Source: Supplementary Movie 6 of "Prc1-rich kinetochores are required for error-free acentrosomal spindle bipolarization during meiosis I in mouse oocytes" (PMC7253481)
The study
The authors film living mouse oocytes maturing in culture and ask how a spindle with two poles is built in cells that have no centrosomes, and which proteins matter for this.

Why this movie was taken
It tests Prc1, a protein that crosslinks antiparallel microtubules. Left panel, "Control" (the methods give a luciferase siRNA as control); right panel, "siPrc1", an oocyte injected with siRNA to lower Prc1. Both are Ndc80 f/f oocytes without Cre, so they keep Ndc80. Green is EGFP-Map4 (microtubules); magenta is H2B-mCherry (chromosomes). Images are confocal z-projections (methods: 11 sections, 4 µm apart). Frames are about 5 min apart; the printed clock (h:min:s) runs from 00:00:00 to about 19:25:30. Zero is probably near nuclear envelope breakdown, but this is not stated for the movie. No scale bar is visible in the frames seen. An asterisk appears in the control panel late on; its meaning is not given.

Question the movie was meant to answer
Does lowering Prc1 change the shape of the spindle, the behaviour of the chromosomes, or the timing of either during meiosis?

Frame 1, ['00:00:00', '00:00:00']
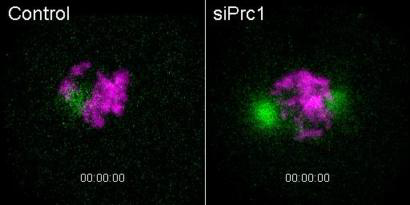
A mouse oocyte has to segregate its 20 bivalents, the paired homologous chromosomes of meiosis I, without centrosomes. In work on these cells, acentriolar microtubule-organizing centres and the chromatin-driven Ran-GTP pathway nucleate microtubules after the nuclear envelope breaks down. Motors such as kinesin-5 then slide antiparallel microtubules apart, and over several hours a ball of microtubules becomes a bipolar spindle. Prc1 crosslinks antiparallel overlaps and, in mitotic cells, is best known for bundling the anaphase midzone. Lowering it therefore asks whether such crosslinks also help build two poles, align chromosomes or set the timing of division. Both oocytes keep Ndc80, so kinetochores should attach normally apart from any effect of Prc1 loss.

Both oocytes are at the very start of assembly, probably close to envelope breakdown: their H2B-marked chromosomes are condensed but irregularly clustered, and neither has a spindle. The control has only a faint EGFP-Map4 patch, lying between the main chromosome mass and a smaller outlying group. The siPrc1 oocyte has two Map4 foci flanking its chromosomes, one much brighter, which are probably microtubule-organizing centres with short asters. Two foci do not yet mean two spindle poles, and the difference between the oocytes may reflect slightly different stages, reporter levels or natural variation rather than Prc1 loss.

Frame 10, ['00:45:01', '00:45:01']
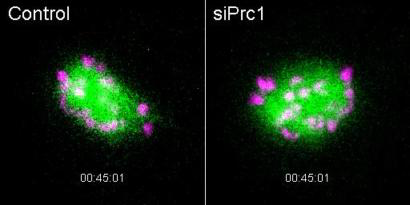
Both oocytes have gone from a few microtubule foci to a dense microtubule mass, and its growth has opened out the chromosome cluster. Until about 15-20 min, EGFP-Map4 is strongest at foci beside the chromosomes. It then spreads among them, by 20 min in siPrc1 and nearer 30 min in the control, probably as chromatin-driven Ran-GTP nucleation adds to output from the organizing centres. The clumped bivalents resolve into compact, separate bodies, many now at the edge of the mass. In other work on mouse oocytes, the growing microtubule ball carries chromosomes to its surface, the step before they form a belt around it.

The bright siPrc1 focus blends into the mass by 40 min, so the two early foci did not simply persist as poles. Lowering Prc1 has not blocked nucleation or chromosome dispersal here. The two masses are about equally long, but the siPrc1 one is about a quarter wider, and the control's has two chromosomes at one end. Neither shows clear poles, and one oocyte each cannot separate Prc1 loss from natural variation or a slightly earlier start.

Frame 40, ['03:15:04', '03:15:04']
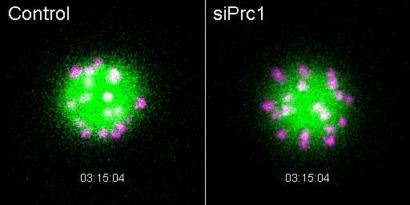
Both oocytes now hold a round, apolar microtubule ball with chromosomes spread mostly around its edge. The control's elongated mass rounds up by about 1 h 10 min to 1 h 35 min, drawing in its two outlying chromosomes, so that early elongation was not a lasting spindle axis. The siPrc1 mass rounds over the same period. Microtubules are probably turning over and being crosslinked in many orientations, with outward sliding not yet aligned along one axis.

From then until almost 3 h the arrangement holds while individual bivalents shift. Most sit at the rim and a few overlie the centre, which fits a surface shell or, especially in the control, a prometaphase belt seen nearly end-on; a projection cannot separate these. By 3 h 15 min the control's bivalents have left part of the rim and its EGFP-Map4 is brighter, which may reflect reorganization or rotation. Lowering Prc1 has not visibly prevented ball formation or chromosome spreading, and neither oocyte shows two poles.

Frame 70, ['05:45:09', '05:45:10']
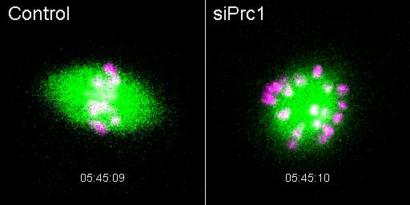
The control oocyte has broken the ball's symmetry and built a bipolar spindle, while the siPrc1 oocyte still shows no clear axis. By 3 h 40 min the control's bivalents lie in a broad band across a still compact microtubule mass, so the change at 3 h 15 min was probably a belt forming or turning edge-on. The band loosens at 4 h 05 min. By 4 h 30 min the mass has lengthened across it, probably because kinesin-5 is sliding aligned antiparallel microtubules apart. Several bivalents are now drawn out along the spindle axis, which suggests kinetochore pulling toward opposite poles. Stragglers then join the equator, giving a narrow plate by 5 h 20 min.

The siPrc1 ball stays round, its bivalents scattered apart from a late cluster at one side. Prc1 may stabilize the overlaps that let sliding become directional, but a spindle seen end-on or normal delay could look similar in this one oocyte.

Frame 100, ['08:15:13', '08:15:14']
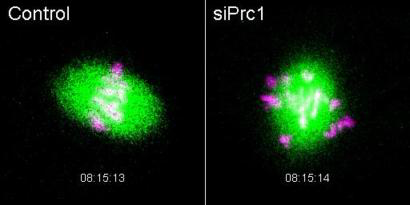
The siPrc1 oocyte now gains a spindle axis, so lowering Prc1 has delayed bipolarization here rather than blocked it. Its mass stays round, with bivalents mostly at the rim, to about 6 h 35 min. The first elongated bivalents appear inside the rim at 6 h 50 min to 7 h, as the mass starts to lengthen; by 7 h 05 min to 7 h 10 min several are stretched in parallel along the same direction and the mass is about 1.4 times as long as wide. That shared orientation suggests their homologous kinetochores are being pulled toward opposite poles. The control reached the same elongation at about 4 h 20 min, so the lag is nearly 3 h. Residual Prc1, or kinesin-5 and other crosslinkers, may suffice, although a spindle rotating from end-on view could contribute.

The new spindle is about 15% shorter than the control's, and alignment is incomplete: compact bivalents remain along its flanks, several outside the dense microtubules, probably without stable end-on attachments.

The control keeps its bipolar spindle. Its bivalents stretch and shift around the equator without separating, so the narrow plate at 5 h 20 min was not a final, static alignment.

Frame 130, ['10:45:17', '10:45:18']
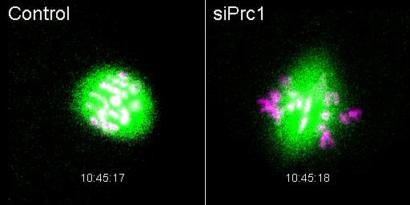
The control oocyte has probably tipped its spindle toward the viewing axis rather than taken it apart. From about 9 h 30 min its EGFP-Map4 outline becomes shorter and rounder, while the bivalents open from a band into separate bodies spread across it, as expected when an equatorial plate is seen increasingly face-on. True shortening with loss of alignment could look similar in projection. No homologues visibly separate into two sets.

The siPrc1 oocyte keeps a spindle axis but does not gather its bivalents into a compact plate. A few central ones stay drawn out along the axis, suggesting tension across homologues, while compact bivalents persist outside the dense microtubules at both flanks. Single bodies also stray to the ends: one lies near or beyond one pole at 9 h 35 min to 10 h 05 min, another beyond the opposite pole at 10 h 20 min to 10 h 30 min, and by 10 h 45 min neither pole has one. Such excursions and returns suggest bivalents attached to one pole only, or not stably. Meanwhile the mass, stubby at 9 h to 9 h 30 min, becomes longer and tapered. Having an axis is therefore not enough: with less Prc1, probably too few stable microtubule bundles capture the peripheral bivalents, although late assembly may contribute.

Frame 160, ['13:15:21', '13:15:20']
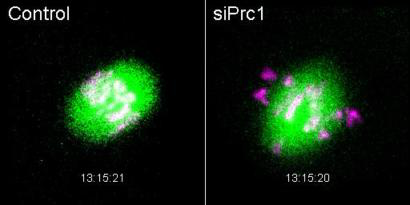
The control oocyte still has its bipolar spindle, which supports tipping rather than collapse as the reason for the earlier rounding. By 11 h 35 min its bivalents form a broad band with microtubules beyond both sides. The spindle then lengthens in view, and by 13 h 15 min it is a clear ellipse with chromosomes across its middle, some drawn out along its axis. The open arrangement at 12 h is probably a tilted plate, since no two sets move apart toward the poles. Homologues remain together, so anaphase has not started even in this control.

The siPrc1 oocyte has a long, tapered spindle at 11 h 10 min to 11 h 35 min, which becomes broader and rounder by 12 h 50 min, from either shortening or tilt. Some central bivalents stretch along its axis, yet others stay outside both flanks for the whole 2.5 h. This persistence weakens simple late assembly as the explanation and favours poor capture or alignment with less Prc1, although one oocyte cannot establish the cause.

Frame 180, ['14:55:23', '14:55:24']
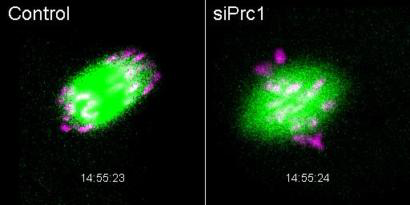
The control oocyte has entered anaphase I: between 14 h 40 min and 14 h 55 min its bivalents go from a spread across the spindle to two sets near opposite ends. Separation probably begins up to 10 min before it is obvious. At 14 h 45 min one chromosome already lies outside the microtubules where one set will arrive, and by 14 h 50 min the rest have opened into many smaller bodies, as if homologues were parting in a tilted spindle. This abrupt split fits separase activation. In other work, APC/C destroys securin and cyclin B1 once the spindle checkpoint is satisfied, and separase then cuts Rec8 cohesin along chromosome arms, freeing homologues. EGFP-Map4 is dense between the two sets, where interpolar microtubules form the midzone that Prc1 normally bundles. The rounder spindle just beforehand was probably tilted or shortened, not falling apart.

The siPrc1 oocyte remains unsegregated. Its spindle lengthens in view and several central bivalents stretch along its axis, but others still lie outside both flanks. Their poorly attached kinetochores probably keep the checkpoint active, although slow meiotic progress could also explain the absence of anaphase. Because this oocyte has not divided, it cannot yet show whether its midzone is defective.

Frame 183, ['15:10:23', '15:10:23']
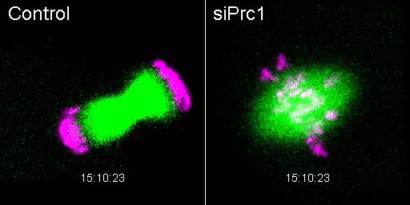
The control oocyte completes chromosome segregation and has probably begun cytokinesis. By 15 h its homologues have nearly all reached the two ends, with a few trailing chromosomes on one side that rejoin their set by 15 h 05 min. The sets then keep moving apart as the spindle lengthens and gather into compact caps with little EGFP-Map4 beyond them. This suggests a shift from kinetochore-driven movement to anaphase B, probably by antiparallel sliding in the central spindle. At 15 h 10 min the microtubules narrow sharply between the sets, most likely because a cleavage furrow is squeezing the midzone to form the first polar body; the cortex is unlabelled, so the furrow is inferred.

The siPrc1 oocyte stays in prometaphase or metaphase. Its central bivalents lose some of their parallel alignment, from tilt or rearrangement, and the same groups remain outside both flanks, consistent with continued checkpoint signalling.

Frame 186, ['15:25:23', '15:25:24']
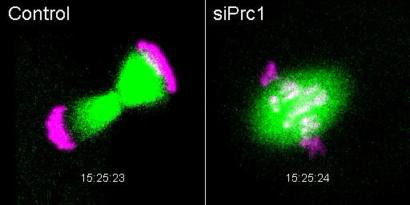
The control oocyte's cytokinesis tightens around the central spindle after chromosome separation has almost finished. The two sets gain little further distance, while the microtubule waist narrows steadily to a thin neck by 15 h 25 min, as expected if a contractile actomyosin ring is compressing the midzone bundles that Prc1 normally crosslinks. The two halves also become unequal: EGFP-Map4 stays dense and fans out to one chromosome set, overlapping its inner edge, but thins near the other, where microtubules are probably depolymerizing or spreading. One half should go to the polar body, but with no cortex marked, this asymmetry does not show which.

The siPrc1 oocyte still holds its homologues together. Several central bivalents regain a parallel stretch along the spindle axis, favouring tilt over lost attachment just before. Its chromosomes now form a rough equatorial band, with the outlying groups beyond either flank, so those bivalents may be near the equator yet still poorly captured.

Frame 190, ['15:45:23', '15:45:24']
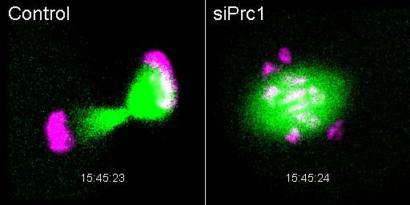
The control oocyte is in late cytokinesis, with its furrow probably packing the central spindle into a midbody. The microtubule neck narrows to almost a point while the chromosome sets gain no distance, so spindle elongation has stopped. The halves bend about the neck, as if the two future cells were pivoting. On one side EGFP-Map4 tapers and thins further near a compact chromosome set, suggesting continued depolymerization. On the other it stays dense and increasingly overlaps a curved set, from tilt or from microtubules surrounding the chromosomes. Which half becomes the polar body remains unclear.

The siPrc1 oocyte keeps its central bivalents stretched along the spindle axis, with no anaphase. By 15 h 35 min the outlying group at each flank resolves into two bodies. On one flank one body stays at the microtubule edge while the other drifts away and toward a spindle end. These are probably neighbouring bivalents parting, though separated homologues cannot be excluded. Their mobility supports weak attachment.

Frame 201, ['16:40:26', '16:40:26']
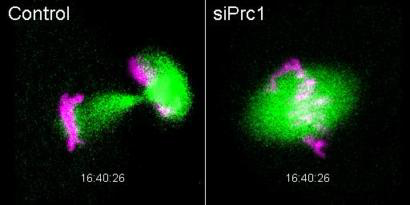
The control oocyte is probably leaving meiosis I and starting its second spindle without an interphase, as Cdk1 activity rises again in other work. In the half with dense EGFP-Map4, chromosomes and microtubules exchange sides. The chromosomes cap the far edge of the fan until about 16 h 10 min. They overlie a rounded microtubule mass by 16 h 20 min to 16 h 25 min, then lie mainly on its bridge-facing side by 16 h 35 min, in two groups. Microtubules are probably shrinking on the midbody side and growing beyond the chromosomes, although the half turning over could look similar. The two chromosome sets come about a quarter closer as this happens. The other set thins into a bar with projecting chromosome arms, and faint microtubules appear on its outer side by 16 h 40 min. The midbody neck persists, so abscission is not evident. Either half could still be the polar body.

The siPrc1 oocyte draws its outlying bivalents inward, including the one that had drifted toward a spindle end. The central ones stay stretched along the axis until about 16 h 30 min, then most chromosomes form an uneven equatorial band with arms beyond both flanks. Capture therefore seems slow rather than permanently blocked, although tilt may contribute. Homologues still show no anaphase.

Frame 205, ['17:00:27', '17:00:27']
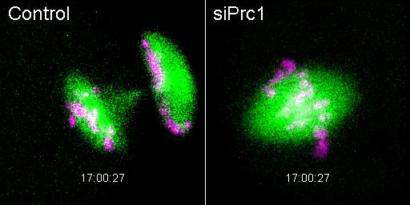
The control oocyte dismantles its anaphase central spindle and builds separate microtubule arrays around the two chromosome sets, strengthening the case for entry into meiosis II. The midbody bridge fades, loses its visible connection to the denser half by about 16 h 55 min and is a faint cone by 17 h. Its microtubules are probably depolymerizing, but abscission remains unproven without a membrane marker. EGFP-Map4 meanwhile builds on both sides of the former bar, probably nucleated around chromatin. The denser array lengthens across the old division axis, as if setting up a new spindle axis. Its chromosomes string along the flank facing the bridge, with most of its microtubules beyond them, and no aligned plate exists yet. Either set could be in the polar body.

The siPrc1 oocyte remains bipolar without anaphase. Central bivalents again stretch along the axis, but groups still protrude at both flanks, so the earlier inward movement did not complete alignment.

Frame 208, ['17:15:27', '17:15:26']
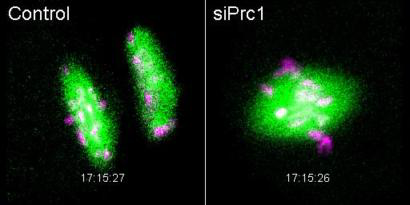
The control oocyte finishes clearing its central spindle and reorganizes both chromosome sets into elongated, meiosis II-like arrays. The last cone of midzone microtubules fades by about 17 h 10 min, and the arrays lie nearly parallel, both long across the old division axis. The dyads, each a pair of sister chromatids, spread along each array: the bar opens into separate bodies, and the chromosomes strung along the other array's flank move in among its microtubules, except for a cluster at one end. Kinetochore capture and motor transport probably drive this dispersal, and neither array has a plate. EGFP-Map4 is now similar in both, since the denser array dims as the other fills in, so density still does not identify the polar body.

The siPrc1 oocyte remains bipolar without anaphase. One body parts from a flank group by 17 h 10 min, and a compact bright body stands out inside the spindle, off the equator, by 17 h 15 min. This suggests continuing poor alignment, though a bivalent seen end-on could contribute.

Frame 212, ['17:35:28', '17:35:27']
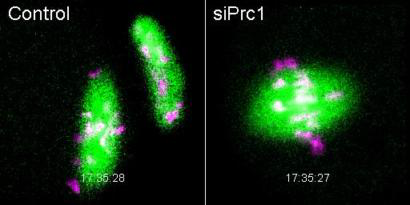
The control oocyte's two chromosome sets now behave differently: one builds a meiosis II-like spindle and starts to congress its dyads, while the other stays a narrow array without a plate. In the first, EGFP-Map4 broadens and several dyads draw into a rough band across the middle by 17 h 30 min, probably through kinetochore capture and plus-end-directed motors. Congression is incomplete: a flank group travels toward one end and a body passes beyond it, while another body stays outside the opposite end. The second keeps its dyads strung lengthwise with a cluster at one end. The congressing set is more likely the egg's and the other the polar body's, but no membrane marker confirms this.

The siPrc1 oocyte draws one flank body into its spindle, further evidence of slow capture. Meanwhile a central body moves off toward the opposite spindle end, and the bright off-equator body persists for 20 min, favouring real misalignment. These are probably bivalents with unstable or one-sided attachments, though early separation of a homologue pair cannot be excluded. Most chromosomes stay near the equator, so anaphase has not begun.

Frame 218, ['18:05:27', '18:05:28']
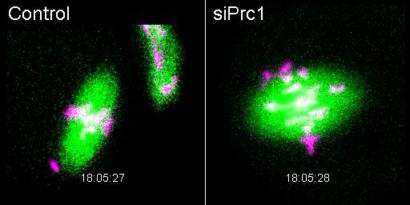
The control oocyte's probable egg spindle completes most of its meiosis II congression. Its loose dyad band tightens into a compact plate across the middle by 17 h 50 to 17 h 55 min, about 3 h after anaphase onset, probably as sister kinetochores gain balanced attachments to opposite poles. Flank and internal stragglers join it, but one dyad remains beyond a pole at 18 h 05 min, probably uncaptured. The body beyond the other pole is lost from view by 17 h 45 min, so its fate is unclear. The neighbouring array still forms no plate, strengthening its identification as the polar body's.

The siPrc1 oocyte remains in meiosis I. The bright off-equator body now looks like one end of a chromosome drawn out toward the equator, so it may be a stretched bivalent rather than the misaligned one I favoured. The body near the opposite pole edges outward, then slightly back, without joining the equator. One flank group spreads into separate bodies and the other persists, so capture remains incomplete.

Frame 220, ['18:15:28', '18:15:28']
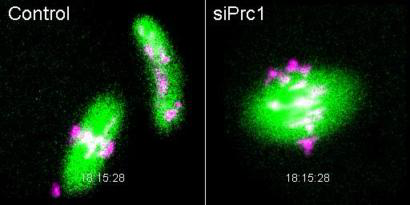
The siPrc1 oocyte recovers its stray chromosome: the body that had sat near one spindle pole since about 17 h 35 min moves inward by 18 h 10 min and merges with the equatorial group by 18 h 15 min. This fits a bivalent with one-sided attachment whose second set of kinetochores has probably been captured, and it makes early separation of homologues less likely. With less Prc1, congression therefore still works but is slow. Central bivalents stay stretched in parallel along the axis, while groups persist outside both flanks, so attachment remains incomplete and anaphase has not begun.

The control oocyte holds its meiosis II plate, consistent with the start of a metaphase II arrest. Chromatin still moves within it: a small body lies off the plate at 18 h 10 min, and a thin strand reaches toward the opposite pole at 18 h 15 min, perhaps a stretched dyad. The uncaptured dyad stays beyond its pole. The probable polar-body array, now visible along its whole length, still strings its chromosomes lengthwise without a plate.

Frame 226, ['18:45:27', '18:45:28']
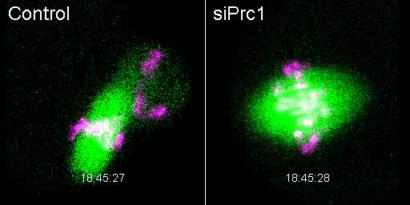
The control's smaller cell abruptly loses its microtubule array between 18 h 30 min and 18 h 35 min: EGFP-Map4 disperses through a round compartment and its chromosomes clump into two groups. The exposed outline strongly supports this being the first polar body. Most of the reporter stays inside for the next 5 min, so the array has depolymerized before the cell loses its contents; by 18 h 45 min the diffuse signal has faded, suggesting leakage, and the clumps have shifted. Another control oocyte of this study also loses its polar-body array through a brief diffuse stage, about 3 h after anaphase against 3 h 40 min here. This is therefore probably a recurring step in polar-body degeneration rather than an accident, although damage from imaging or injection is not excluded. The egg spindle's near end now tapers toward the clumps, so overlap in projection or a reopened connection to the egg is also possible.

The egg rescues its uncaptured dyad, which travels outside the spindle from beyond one pole and joins the plate's flank by 18 h 45 min. This fits lateral transport by plus-end-directed motors, probably including CENP-E.

The siPrc1 oocyte remains in meiosis I. Its central bivalents look shorter and less parallel from 18 h 40 min, through rotation or altered attachment, while groups persist at both flanks without anaphase.

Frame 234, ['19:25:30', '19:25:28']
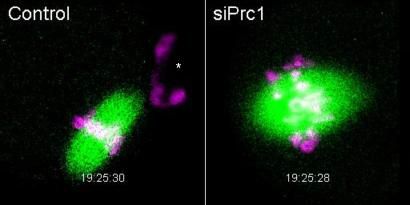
The control egg settles into what looks like metaphase II arrest beside a dying polar body. The polar body's remaining EGFP-Map4 is gone by 19 h, most likely leaked or degraded, leaving clumped H2B-marked chromatin. The asterisk now beside it very probably marks the polar body, since another movie of this study places one beside polar-body chromatin after its microtubules are lost. The egg spindle's tapered end rounds off and its chromatin overlap disappears, so the apparent contact was probably overlap in projection, though a brief connection is possible. A compact bipolar spindle persists with a plate across its middle and chromosomes at both flanks, probably held by Emi2 inhibiting APC/C.

The siPrc1 oocyte remains in meiosis I, about 4.5 h after the control's anaphase. One flank group splits by 19 h, and its separated body stays outside the spindle. Central bivalents stretch in parallel until about 19 h 15 min, then look shorter and rounder, one ring-like, probably from tilt or altered tension. In this pair, Prc1 depletion accompanies slow bipolarization, incomplete alignment and no anaphase, probably through unstable attachments and checkpoint signalling. The control was itself slow, since another control of this study divided at about 7 h 45 min, so the missing anaphase is weaker evidence than the chromosome behaviour. The siPrc1 anaphase midzone remains untested.

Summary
A mouse oocyte builds its meiotic spindle without centrosomes: microtubules form a ball around the chromosomes, then sliding, crosslinking and kinetochore attachment organize two poles. Both oocytes began with microtubule foci and condensed chromosomes, filled in a microtubule mass by 45 min and formed an apolar ball by about 1.5 h. The control became bipolar between 4 h 05 min and 4 h 30 min and had a narrow plate by 5 h 20 min, although its bivalents kept shifting. Its homologues separated between 14 h 40 min and 14 h 55 min, and its central spindle narrowed to a neck by 15 h 25 min. Both chromosome sets then rebuilt microtubule arrays. The probable egg formed a meiosis II plate by about 17 h 55 min and kept it, while the probable polar body lost its microtubules between 18 h 30 min and 18 h 35 min. The siPrc1 oocyte gained an axis only at about 7 h. Its central bivalents stretched repeatedly, but others stayed at the flanks, and anaphase had not begun by 19 h 25 min.

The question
The movie answers partly. In this pair, lowering Prc1 accompanies bipolarization nearly 3 h late (the same elongation at about 4 h 20 min and 7 h 10 min), so a bipolar spindle can still form. This agrees with later work in mouse oocytes, where kinetochore-bound Prc1 is reported to promote kinesin-5-driven bipolarization (PMC12214816). Spindle shape differs within meiosis I: the siPrc1 spindle is mostly 1.3-1.5 times as long as wide, against 1.7-1.9 in the control at 5 h 30 min to 7 h 30 min, though the control also looks round when it later tilts or shortens. Chromosome behaviour differs most: about 15-25% of the siPrc1 chromatin signal lies outside the spindle for hours and 12-14% near the end, against 7% or less in the control from 5 h to anaphase. Timing of division differs too, but this control divided at about 14 h 50 min, while another control of this study divided at about 7 h 45 min, so the missing siPrc1 anaphase is weak evidence alone. One oocyte each, unmeasured knockdown and tilt in projection prevent a causal conclusion. Prc1's role in the anaphase midzone is untested.

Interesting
First, stretched central bivalents coexist with uncaptured flank bivalents in siPrc1 (10 h 45 min to 19 h 25 min). Oocytes with half the normal kinesin-5 gene dose show a similar pattern, with chromosomes stretching in the inner but not the outer spindle and anaphase late or blocked (PMC12457643). Weak spindle elongation may therefore explain it as well as any role of Prc1 in capture. The coexistence is clear; its cause is uncertain. Prc1 rescue, cold-stable microtubule staining and Mad2 imaging would test attachment and checkpoint signalling; checkpoint inhibition would show whether signalling blocks anaphase.

Second, the control's probable polar body builds an elongated array but no plate, then loses it within about 5 min (18 h 30 min to 18 h 35 min), before most of the reporter leaves. Another control's polar body also loses its array through a brief diffuse stage, about 3 h after anaphase, so this may be a regular step in degeneration. I am confident of the loss, less of the cause. Membrane, calcium and viability dyes would help.

Third, a control dyad travels outside the spindle from beyond a pole to the plate (18 h 15 min to 18 h 45 min), suggesting lateral kinetochore transport. I am fairly confident of the path. Fast three-dimensional kinetochore tracking with acute CENP-E inhibition would test it.

